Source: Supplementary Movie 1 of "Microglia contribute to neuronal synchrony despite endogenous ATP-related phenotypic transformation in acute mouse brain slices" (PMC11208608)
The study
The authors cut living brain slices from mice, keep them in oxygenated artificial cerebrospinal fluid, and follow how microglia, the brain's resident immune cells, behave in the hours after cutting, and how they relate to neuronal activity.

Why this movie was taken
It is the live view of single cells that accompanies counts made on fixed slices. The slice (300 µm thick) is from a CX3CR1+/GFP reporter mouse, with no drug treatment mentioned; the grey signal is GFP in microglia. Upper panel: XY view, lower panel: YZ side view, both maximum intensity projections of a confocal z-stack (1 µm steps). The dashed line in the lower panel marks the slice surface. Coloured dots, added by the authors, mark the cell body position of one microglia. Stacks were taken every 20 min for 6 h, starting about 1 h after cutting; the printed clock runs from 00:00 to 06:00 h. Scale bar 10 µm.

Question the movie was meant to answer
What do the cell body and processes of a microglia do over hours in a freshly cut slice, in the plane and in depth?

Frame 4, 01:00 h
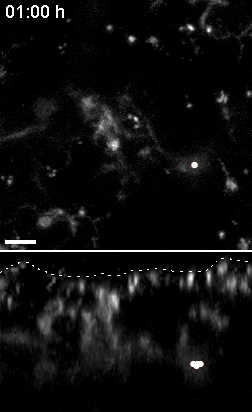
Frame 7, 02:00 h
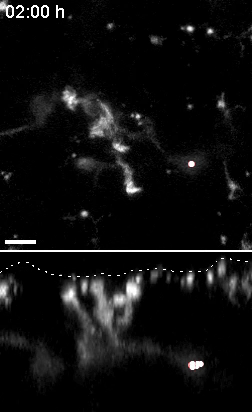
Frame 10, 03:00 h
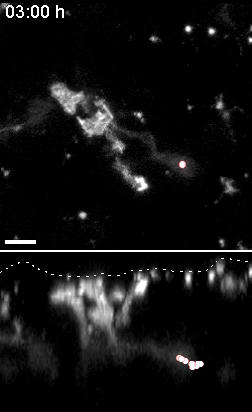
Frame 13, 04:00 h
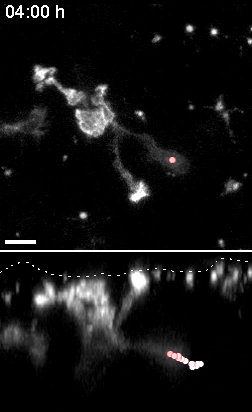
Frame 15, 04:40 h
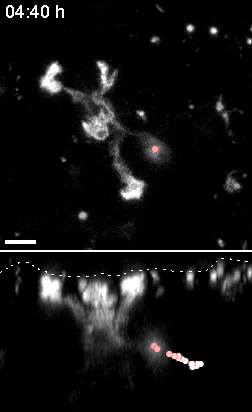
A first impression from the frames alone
An apparently anucleate fragment survives for hours as a bead, swells and dilutes, then vanishes. Seen: twigs fade from 01:20 as the bead brightens; it remains for hours, becomes wider and dimmer at 04:40-05:00, and is absent at 05:20 with no GFP arm touching it. The notes found nearly constant total GFP during swelling. Inference: membrane stayed sealed for about four hours, then ion balance failed and it lysed. Detachment or uptake by unlabelled cells remains possible.

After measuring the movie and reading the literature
Stranded microglial bits swell, then vanish
Near the surface of cut brain slices, small rounded bits of microglia with no visible cell body stay bright for hours, and 6 of the 10 tracked bits that vanished had become wider and dimmer when last seen, which could mean that they swelled and leaked.

What is untested comes first. These movies contain no membrane dye, ion or voltage reporter, osmotic test or label for other cells, and are sampled every 20 min. Lysis and its cause are inferred.

The first reader's observation holds. At 00:00-00:40 the object is a thickened node on a thin forked GFP arbor with no visible soma. Between 01:00 and 02:00 it rounds up and doubles in signal while the twigs fade. It stays stable for over two hours. At 04:40 and 05:00 it widens about 1.4-fold and its peak falls from 234 to 168, while summed signal changes by about 9%. At 05:20, 1.5% remains. The bead was not clipped and a neighbouring bead did not change.

I then screened round beads in Movie 1 and the six panels of Movie 3. Ten vanished; 6 of 10 were over 15% wider and dimmer when last seen (1 of 3 in Movie 1, 5 of 7 in Movie 3), against 1.1% of 372 ordinary time points. Thirty-five lasted to the end with stable width; 20 tracks could not be classified. Losses occur at different times in one field, which argues against a shared disturbance.

Several results limit the claim. Four of 10 did not meet the criterion, and another bead outside the screen vanished at stable width. Constant signal during swelling held for the main bead only: in four other swelling beads the sum fell 24-51% at the first clearly dim sighting. One faded over about 80-100 min, and one was overlaid by passing haze. Leakage, or digestion, fits those better than pure dilution. A faint ring remained at one site in Movie 3, but most sites showed no trace.

The best reading, at about 60%, is swelling followed by membrane failure. Engulfment by unlabelled astrocytes is the main rival, since astrocytes clear microglial debris; it explains gradual fading but not the main bead's widening at constant signal. Detachment is possible so near the surface. The arbor reaches the crop edge, so isolation and lack of a nucleus are unproven; a GFP process overlapped it when the bead formed.

Figs 1 and 2, keyword passages of the text and Methods, and supplementary text do not discuss fragments, though beads are visible in Fig. 2a. Ballooning then rupture is established for whole cells (PMC10987646). What remains new is its likely counterpart in small microglial fragments within these slices. One-minute imaging with a membrane-impermeant dye, an astrocyte label and an osmotic protectant would decide it.

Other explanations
1. Uptake and digestion or acid quenching by unlabelled astrocytes, about 18%. For: astrocytes engulf microglial debris; the gradual fade of (191,183) and the falling sums fit digestion. Against: in the main bead, widening at near-constant signal, no displacement, and 98% loss within 20 min. Untested: no astrocyte label.
2. Uptake by a GFP+ microglial process, about 6%. For: dim GFP nearby at frames 13-16, and a bright object at the bottom edge lost in the same interval. Against: no bright arm in contact, no bead inside one.
3. Detachment into the perfusate, about 7%. For: the bead is only about 3-4 µm below the marked surface under 3 ml/min flow. Against: does not predict swelling. Could apply to the non-swelling losses.
4. Defocus or axial drift, about 4%. Against: projected z-stack, neighbours unchanged.
5. Bleaching or display rescaling, <2%. Against: neighbours stable.
6. Tip of a living cell outside the crop, about 3%. For: the arbor leaves the crop. Against: the bead does not move.

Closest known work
Nearest, opened: PMC10987646. Ferroptotic macrophages and fibroblasts balloon and then rupture through NINJ1; without NINJ1 balloons persist. Same: ballooning, then rupture. Differs: whole cultured cells, chemical inducers, rupture measured directly.
Opened: PMC9592609. Dying CX3CR1-GFP microglia fragment and astrocytes engulf the debris. Same: GFP+ microglial fragments. Differs: drug depletion, and a different fate, which is my main rival.
Abstract only: PMC4490561 (anucleate beads shed from apoptotic monocytes), PMC3720895 (swelling and rupture after nanoelectroporation), PMC7667883 (astrocytes engulf microglial debris).
What is left as new: the hours-long persistence of small microglial fragments in an acute slice, and widening and dimming before loss in 6 of 10. My searches found no account of it, but were limited to titles and abstracts of open papers.

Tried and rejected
- Clipping as cause of the main bead's flat sum: rejected (peak ≤236). Brighter beads, b191 and Movie 3 (116,208), are clipped before dimming, so their sums are less reliable.
- Focus, bleach or contrast jump at frame 17: rejected by neighbours.
- Swelling before every loss: rejected. In the screen, (110,25) had diameter ratio 1.04, (187,146) 1.14 with no dimming (peak 0.95), (150,134) 0.90, and b191 1.13 with peak 0.68 (near miss, sum down about 20%). Bead (132,38), not in the screen's list, also vanished at stable width.
- Constant signal during swelling as a general rule: rejected; true for 1 of 5 swell-and-dim beads measured. Bead (44,93) was not measured this way.
- Ghost at the main site: 2.5 vs background 95th percentile 0.97, but 3-4 px off and very dim; (132,38): 11.3 vs 9.2; (109,25): 2.4 vs 3.2, none; b191: 0.4 vs 8.2, none. No general ghost.
- Side-view tracking after frame 9: abandoned, another cell overlaps.
- First screen returned no output; a faster one replaced it. Thresholds were chosen after seeing examples, and no independent test set exists.

